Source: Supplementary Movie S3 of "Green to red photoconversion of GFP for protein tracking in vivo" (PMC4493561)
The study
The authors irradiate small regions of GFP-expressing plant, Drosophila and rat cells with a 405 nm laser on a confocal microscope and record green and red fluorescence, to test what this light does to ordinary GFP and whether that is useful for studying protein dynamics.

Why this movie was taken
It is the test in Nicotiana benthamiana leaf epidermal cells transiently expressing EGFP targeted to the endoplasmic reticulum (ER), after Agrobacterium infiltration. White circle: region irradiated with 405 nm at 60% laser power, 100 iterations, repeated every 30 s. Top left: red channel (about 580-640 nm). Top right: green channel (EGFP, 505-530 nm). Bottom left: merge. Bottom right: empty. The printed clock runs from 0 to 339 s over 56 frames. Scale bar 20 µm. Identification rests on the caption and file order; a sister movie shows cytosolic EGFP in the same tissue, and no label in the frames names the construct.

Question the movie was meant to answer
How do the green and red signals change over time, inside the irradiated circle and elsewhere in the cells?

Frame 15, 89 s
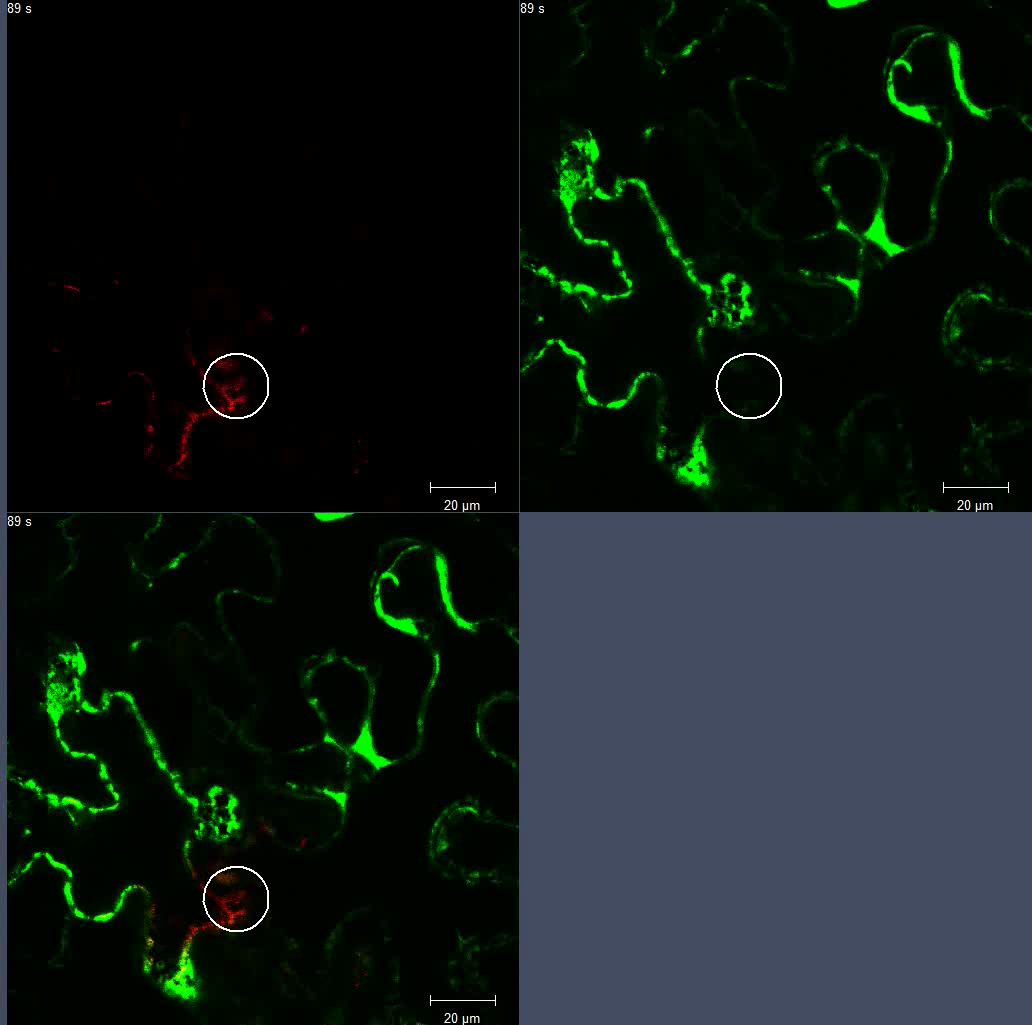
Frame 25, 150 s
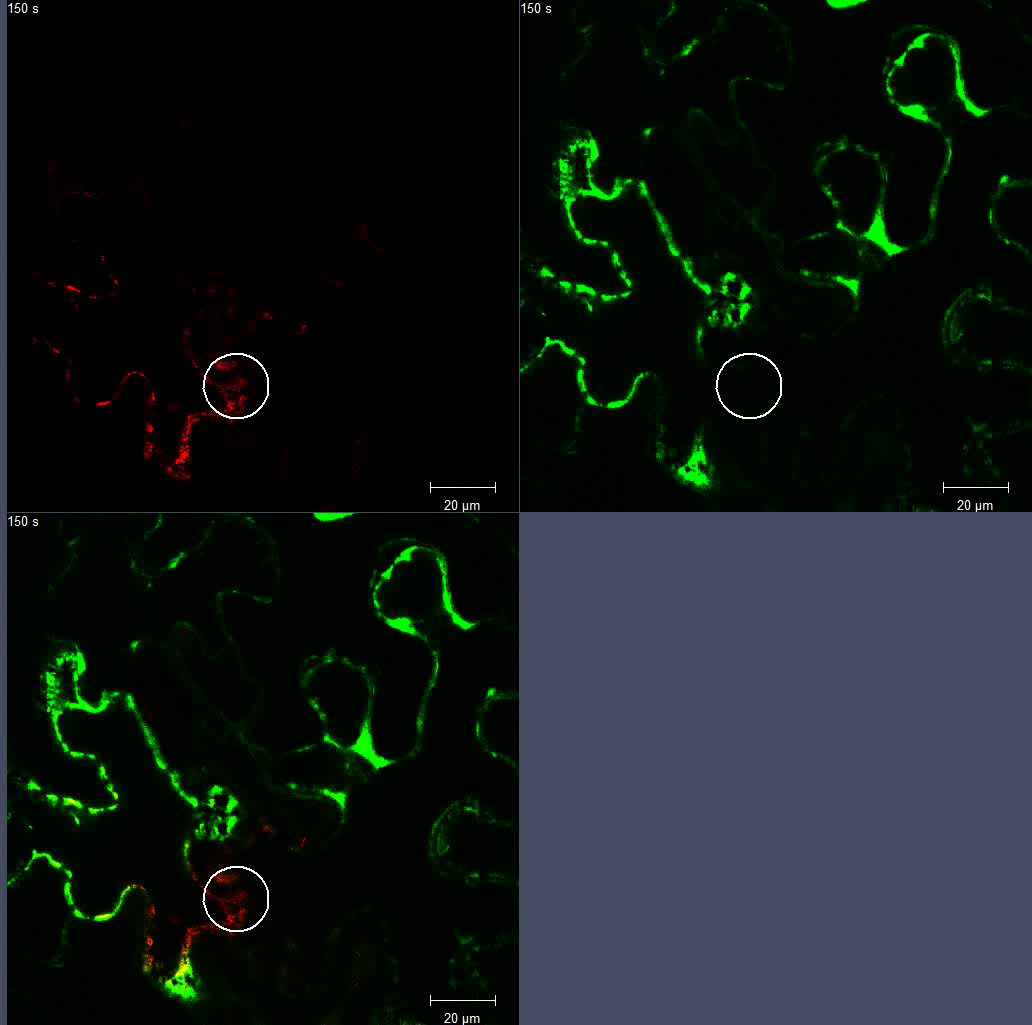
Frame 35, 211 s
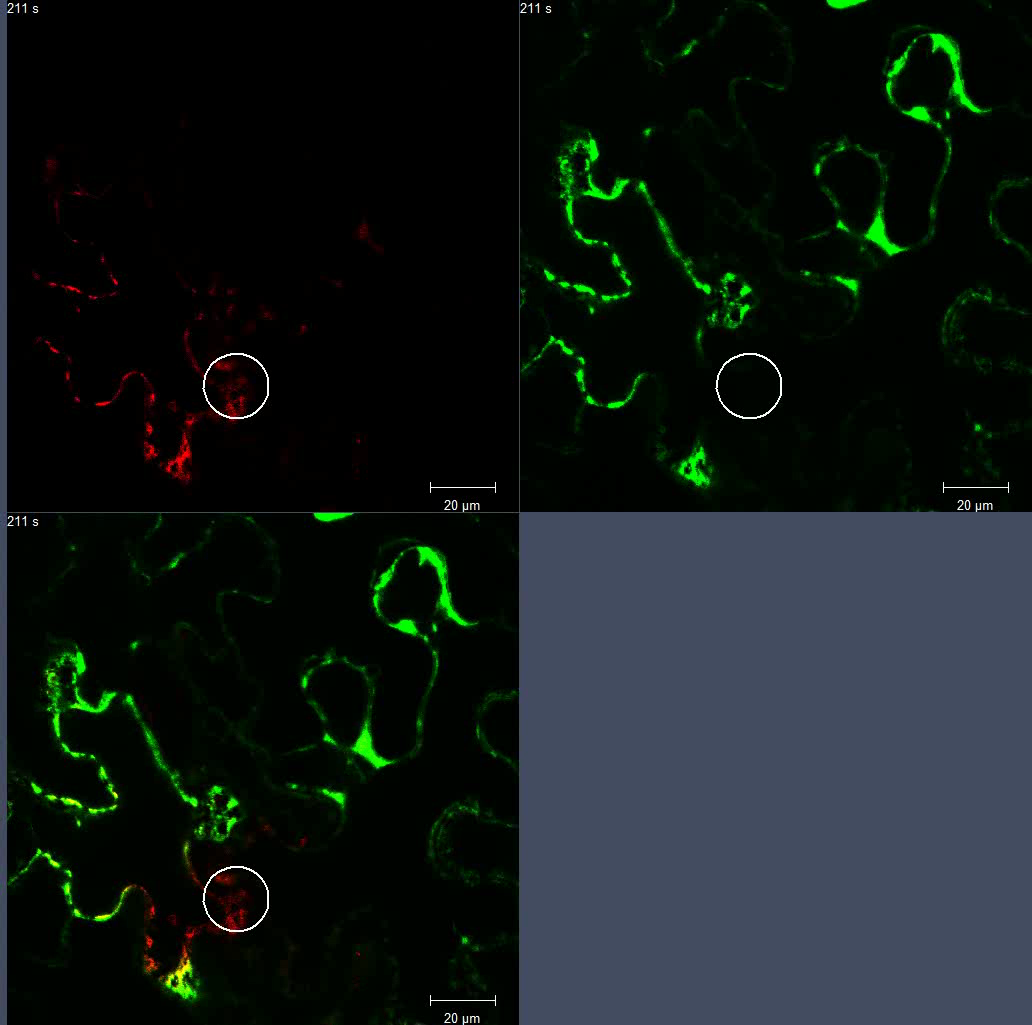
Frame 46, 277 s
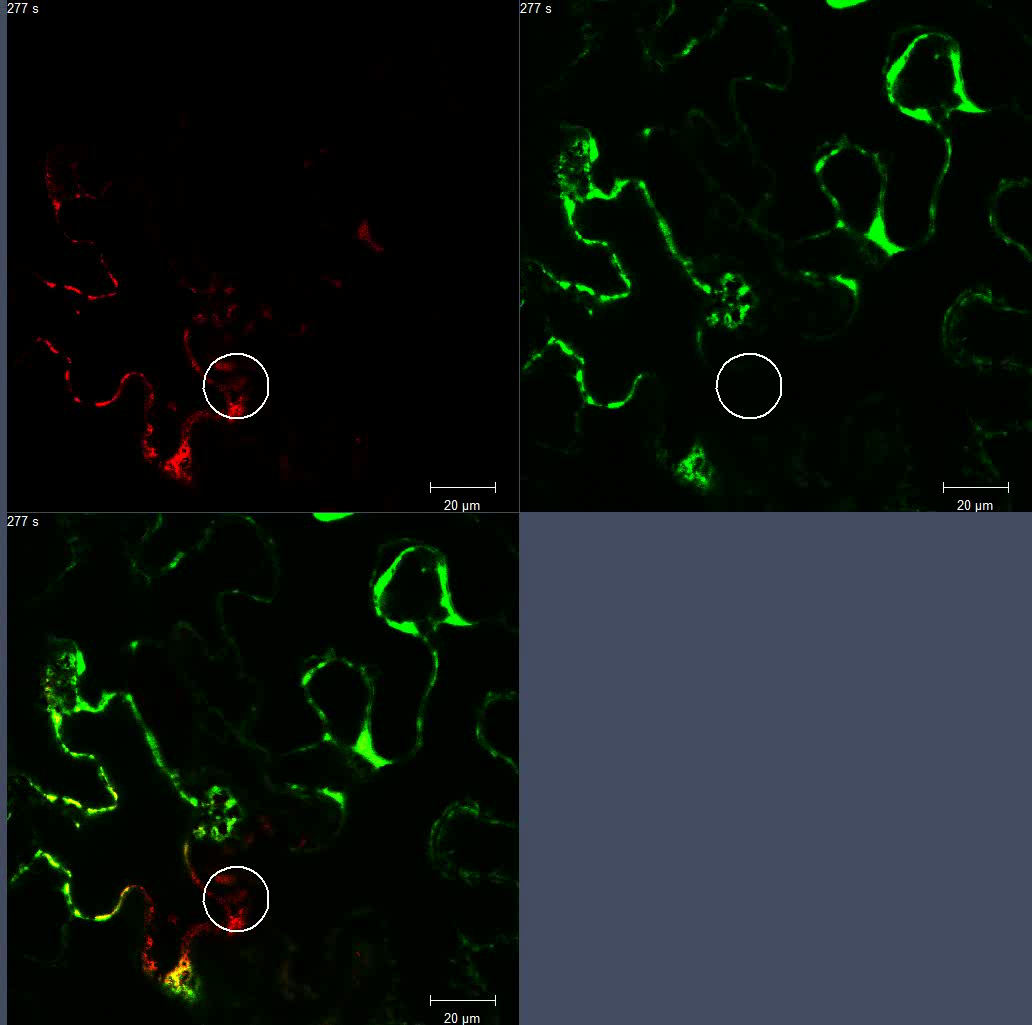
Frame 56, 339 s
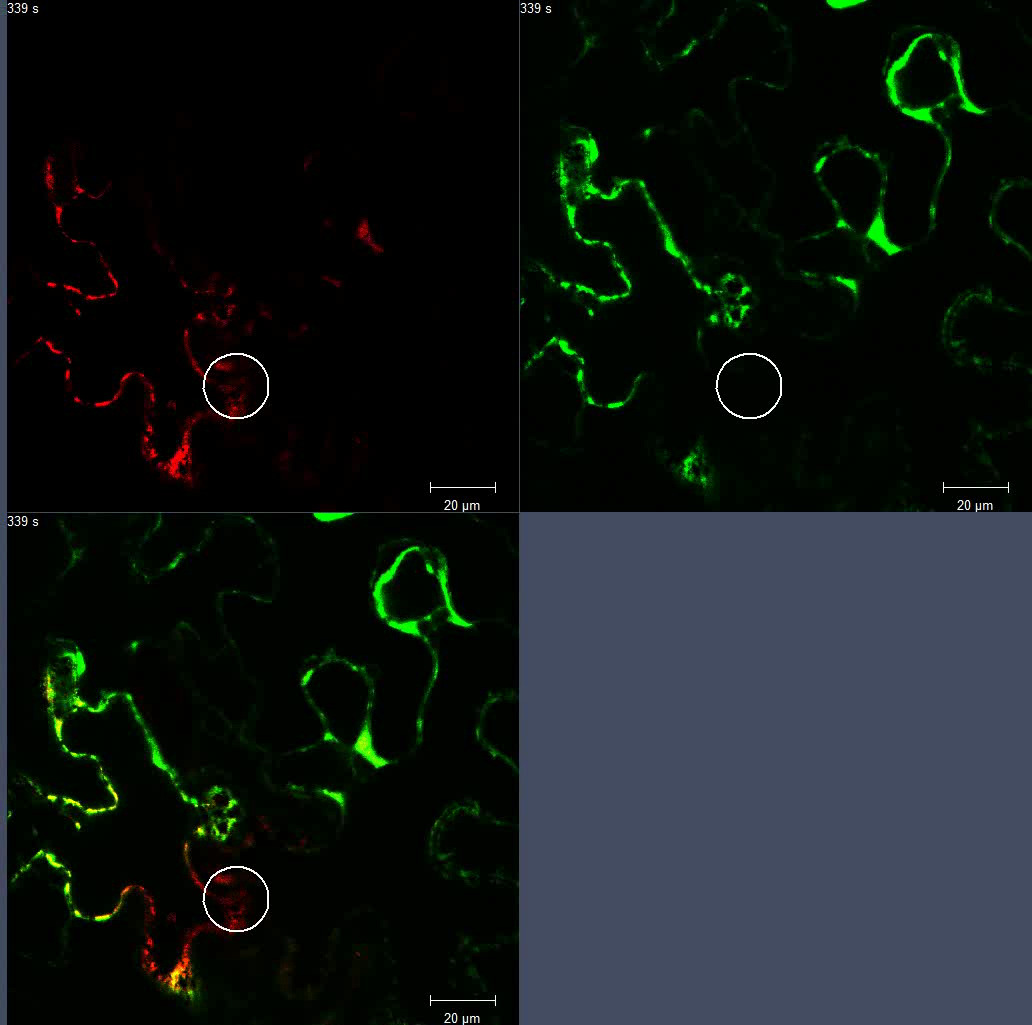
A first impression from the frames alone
Red-emitting EGFP keeps increasing outside the circle after the circle has almost no visible green EGFP left to convert. Seen: by 89 s the circle is nearly empty of green, and the kymograph shows no return between doses. Red inside stays roughly level, apart from one local rise and fall at the lower edge. Yet red along the thick cytoplasm, both wavy margins and the far mottled patch keeps growing for another 250 s. Inference: simple 'convert in the circle, then export' needs a supply that the green channel does not show. Options are a small green inflow below the display threshold that is converted at every dose; conversion above or below the optical section, where the 405 nm cone is wider; stray 405 nm conversion along the margins; or an intermediate that leaves the circle dark and becomes red-emitting over tens of seconds. The last would be the most novel, but it is a guess.

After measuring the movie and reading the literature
Red GFP keeps growing after the target empties
In one leaf cell movie, red GFP around a laser-treated spot kept rising long after the spot had lost its green GFP with no visible refill, most simply because the laser also converts GFP just outside the imaged slice, which is not directly tested.

What could not be tested comes first: there is no z-stack, single-dose or fixed-cell control, so the cause is inferred from one site in one movie.

A circle in a leaf cell with GFP in its endoplasmic reticulum was hit with 405 nm light 11 times, each for about 14.5 s. The authors say GFP turns red in the circle and travels. The first reader noticed that the circle soon holds no green, yet red grows elsewhere.

That is seen. Mean circle green falls from 134 to 35 after one dose, 7.7 after three and 3.9 at the end, over an unclipped floor of 2.8. Circle red stays at 24-30. Outside red climbs from 154k at 101 s to 640k at 339 s. Gains per full cycle stay at 43-89k. Red rises across 11 of 11 doses and within 11 of 11 dose-free intervals.

Green does not return. After removing a field-wide dip, refill is above zero in 1 of 11 intervals. Uncorrected, it is +5.3 units after dose 1 but at most 0.37 from dose 3 on, about 1k in all, far short of what dose 1 spent for similar red. The reader was too strong on one point: green outside does fall, by about 90% in the left strip.

I asked whether that fall follows straight-line distance, as a light halo would, or path length along the visible network, as in-plane drainage would. In 213 blocks near the circle it follows straight distance (partial correlation 0.54 to 0.63; path -0.30 to -0.34). Red follows straight distance early and path late. I infer conversion in a halo and out of plane, then ER transport, at 60%.

Several measurements go against this. Of 144 strongly depleted blocks, 29 have almost no red. The upward sector at 8-17 um lost no green with dose 1, so the halo is uneven. Hidden links in other planes could mimic straight distance.

The cytosolic sister movie refills in 13 of 14 intervals and shows red leaving the circle after each dose. So the whole finding repeats in 0 of 3 movies. Its red also rises with 405 off in 12 of 14 intervals, with wide scatter. This leaves a slow dark intermediate possible (8-10%); a light-independent stage is known under low oxygen with reductant.

Fig. 5a prints the pattern and the text credits travel. Light and diffusion reaching past a chosen region are known in FRAP. For this cell, outside red should not be read as transport from the circle alone.

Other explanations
1. In-plane green inflow converted during each dose: about 15%. For: S4 does this (refill in 13 of 14 intervals; red spikes by about 32 and then leaves); neighbouring green drains. Against: corrected refill above zero in 1 of 11 intervals; green loss tracks straight distance, not path. Survives only if inflow happens in doses and not between them.
2. Slow dark red-forming intermediate: about 10%. For: whole-field red rises with 405 off in 11 of 11 S3 intervals and 12 of 14 S4 intervals; light-independent EGFP changes over minutes are known under low oxygen with reductant. Against: the rise is front-loaded (11.9, 6.3, 3.4, 4.4k per frame); circle red stays flat; the paper reports no lag in purified EGFP. S4 intervals scatter widely (-68k to +170k). Out-of-plane influx fits equally.
3. Transport of red or green by ER through planes not imaged, with no halo: about 10%. For: cells are thick and hidden links are likely. Against: nothing in these data excludes it.
4. Uniform stray 405, or conversion by the 488 imaging beam: under 2%. Upper-right loop red is 0.26; the paper saw no red from 488 alone.
5. Display or codec artefact: about 3%. Strong pixels show the same rise and Fig. 5a agrees.
The field-wide 15% post-dose green dip does not inflate red much: fractional red gain within intervals is 0.09-0.19 early and 0.02-0.04 late, not constant.

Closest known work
Nearest opened: PMC4493561, the source; same data, red outside explained as travel, supply not examined.
PMC5910415 (opened at passages): PyFRAP; bleaching is wrongly assumed to stay in the region, and scatter and diffusion during bleaching blur it. Same class of problem; not EGFP redding or plant ER.
PMC7405548 (opened at passages): light-independent evolution of EGFP redding products over minutes; purified protein, low oxygen, reductant.
PMC6829896 (opened at passages): EGFP/EYFP oxidative redding; no slow intermediate in the passages read.
PMC4575167 (opened at passages): GCaMP redding by 450-500 nm light.
PMC3557157 and PMC5853952 (abstracts only, not opened): FLIP analysis; protein flow in plant ER by FRAP.
Left as new: the count that one irradiated circle gets no green refill while field red gains at a near-steady rate, and the straight-line pattern of green loss. Both are small additions.

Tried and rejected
- Green inflow hidden below black: green is not clipped and refill is negligible after dose 2.
- Constant red yield per green lost: unusable, green saturated and channels uncalibrated.
- Late red at the far mottled patch as proof of transport: weak red is clipped (Fig. 5a).
- Radial green loss alone as proof of a halo: drainage toward a sink would also grade with distance, so straight and path distance were compared.
- Drift or splices: at most 0.6 px, none seen.
- Green sawtooth as biological exchange: it is field-wide.
- S1 and S2 as controls: circles stay green.
- S4 after about frame 72: all signals jump, probably focus; left out of step counts.

